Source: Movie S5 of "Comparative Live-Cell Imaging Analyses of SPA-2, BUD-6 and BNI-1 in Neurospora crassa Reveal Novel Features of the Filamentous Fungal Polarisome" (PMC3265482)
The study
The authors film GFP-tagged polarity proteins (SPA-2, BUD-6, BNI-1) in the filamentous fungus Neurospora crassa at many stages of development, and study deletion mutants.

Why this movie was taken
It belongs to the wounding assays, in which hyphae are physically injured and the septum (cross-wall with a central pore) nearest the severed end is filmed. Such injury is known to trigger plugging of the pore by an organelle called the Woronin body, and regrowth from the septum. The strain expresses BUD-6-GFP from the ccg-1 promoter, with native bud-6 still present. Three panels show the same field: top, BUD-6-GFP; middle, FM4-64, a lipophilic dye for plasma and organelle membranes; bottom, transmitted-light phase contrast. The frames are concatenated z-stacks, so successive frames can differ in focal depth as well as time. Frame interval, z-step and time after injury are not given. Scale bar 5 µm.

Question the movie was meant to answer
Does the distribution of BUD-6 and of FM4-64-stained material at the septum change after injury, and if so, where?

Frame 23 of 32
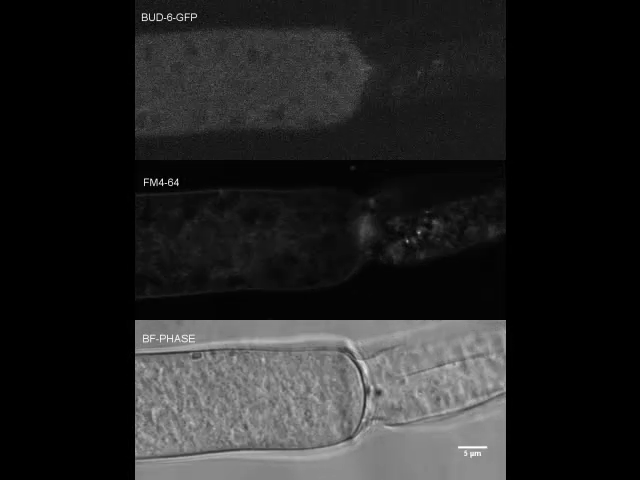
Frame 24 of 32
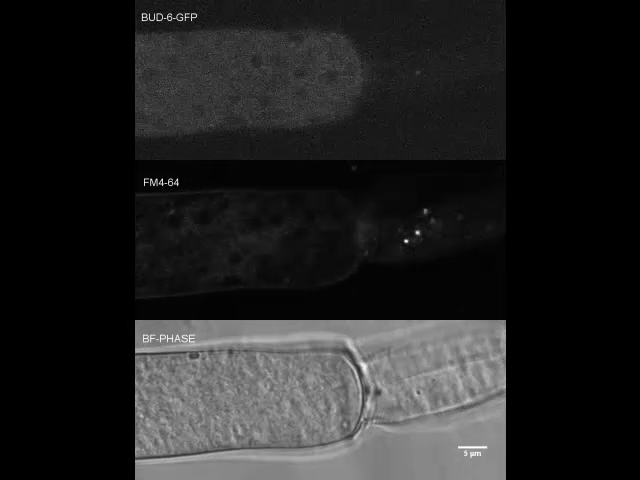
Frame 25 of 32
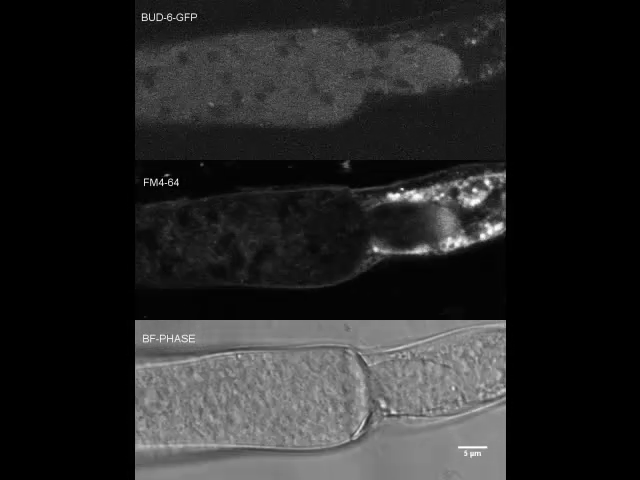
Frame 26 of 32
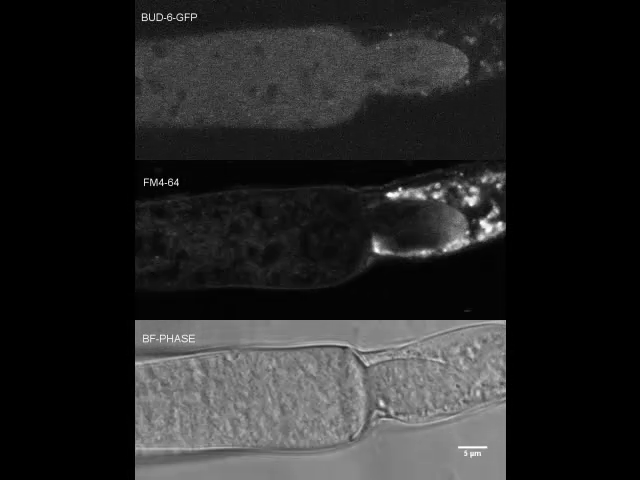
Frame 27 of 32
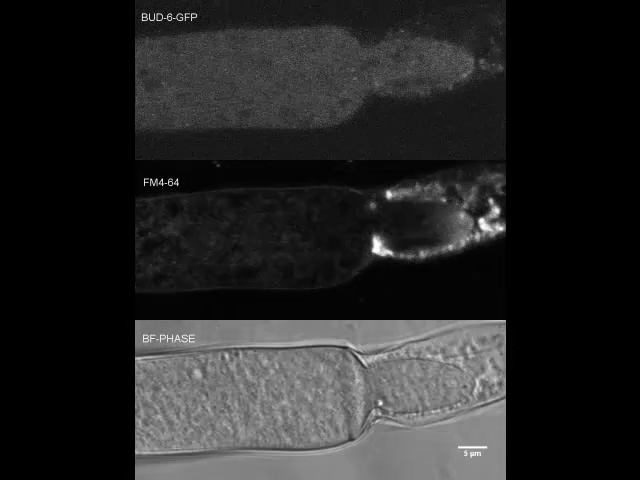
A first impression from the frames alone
The new hypha may grow out beside the plug, pushing it aside, instead of through a cleared pore. Frames: before outgrowth the refractile bodies, FM4-64 pile and BUD-6 cluster sit near mid-septum. Afterwards refractile bodies, a bright FM4-64 mass and a small BUD-6-GFP focus lie together at one edge of the neck, while cytoplasm crosses the rest. Inference: the plug and its associated membrane may move as one unit to the margin like a trapdoor, or remain near their original place while the tip breaks out next to them. The background describes plugging and regrowth but not the plug's fate.

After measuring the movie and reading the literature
New fungal tip shoves wound plug aside
In one filmed regrowth of a wounded fungal thread, the plug in the cross-wall ends up about 2 micrometres further to one side, at the edge of the new hypha's neck, which the source paper already reports as the plug being 'pushed aside'.

Missing tests first. The moment of emergence is not filmed, and neither the Woronin body nor the septal wall is marked. What moved the plug, and whether the tip left through the pore or beside it, cannot be tested here.

After a Neurospora hypha is cut, the nearest cross-wall is plugged and a new tip grows from it. The first reader noticed that the plug seems to end at one edge of the new neck. In this single event that is real. Between the third stack (before outgrowth) and the fourth (after), the BUD-6 focus moves about 2.2 um sideways relative to the living cell's own axis, and a dark refractile body drops by about 11 px, against about 3 px of drift in the opposite sense. The old site holds no BUD-6 excess in any slice of the last stack, while the new site rises to 2.1 times cytoplasm. A large FM4-64 mass lies with them, and cytoplasm crosses a neck some 8.5 um wide.

Several measurements narrow this. Against the dead compartment's walls, the plug was already about 1.5 um off-centre towards the side where it ended, so it moved further out and did not cross over. A smaller FM4-64 spot ends at the opposite edge, so 'one unit' is not established. The FM4-64 position before outgrowth is distorted by a separate bead, and the later mass is saturated. Which of two refractile bodies is followed is uncertain.

In the other wounding movies, only S11 allows a comparison before and after. There the dark body stays near the axis: y69 in frame 18, y71-72 in frames 40-51, with the axis at y70-71, and cytoplasm and outgrowths surround it. S6 begins with the tip already out; its BUD-6 stays at the septum without a sideways trend. S7 does not resolve the plug. Sideways displacement is therefore 1 of 2 comparable events, matching the authors' 'either pushed aside or remained in place'.

The finding is the authors' own. The text says the complex of Woronin body, BUD-6 and FM4-64-stained material 'became pushed aside by the emerging tip (Figure 4B, 25 min)'. Figure 4B marks these structures in this movie, and Figure 15E draws the tip leaving beside the displaced plug. The Discussion already suggests following labelled HEX-1. Only a measurement is added; where the septum opens stays an open question. Interest is low.

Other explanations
1) Plug stayed near its original place and the neck opened beside it, about 13%: for, relative to the dead compartment's walls the plug was already about 1.5 um towards the side where it ended, and the plug in S11 stays near the axis; against, about 11 px movement with 3 px drift of opposite sense, and the old site is empty. 2) Old plug dispersed and the basal mass is new or debris, about 10%: for, emergence unfilmed and FM4-64 debris abundant; against, BUD-6 and refractile bodies are together before and after. 3) Drift or focus artefact, about 2%: against, whole stacks compared and drift measured.

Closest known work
PMC3265482 (source, opened): same movie, same observation, same 'pushed aside' reading; left as new is only the measurement. PMC5745230 (opened, keyword search, no passage on regrowth or consolidation): Woronin body sealing of pores. PMC2690989 (opened, wounding passages): tethering and sealing; displacement not in the passages returned. PMC10023807 (opened, no passage on regrowth): septal plugging proteins in Aspergillus oryzae. PMC5656841 and PMC5519613 listed, not opened.

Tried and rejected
Drift and focal depth as sole cause. Rejected my own first statement that the plug crossed to the other side: true against the living cell's axis, not against the dead compartment's mid-line. Rejected the FM4-64 centroid of frames 20-22 as the position of the pile, since a separate bead dominates it. In S11 the automatic tracker found the plug in frames 4-5, 10-12, 17-18, 40, 44, 47 and 51; in frames 29-37 and others it caught the wall and was discarded. In S6 the focus sits at y47-56 in most bright slices, with no progressive sideways trend, but spans y38-66 because it is a pair or ring. Five searches surfaced no other paper, by title or opening, on displacement of the plug during regrowth.

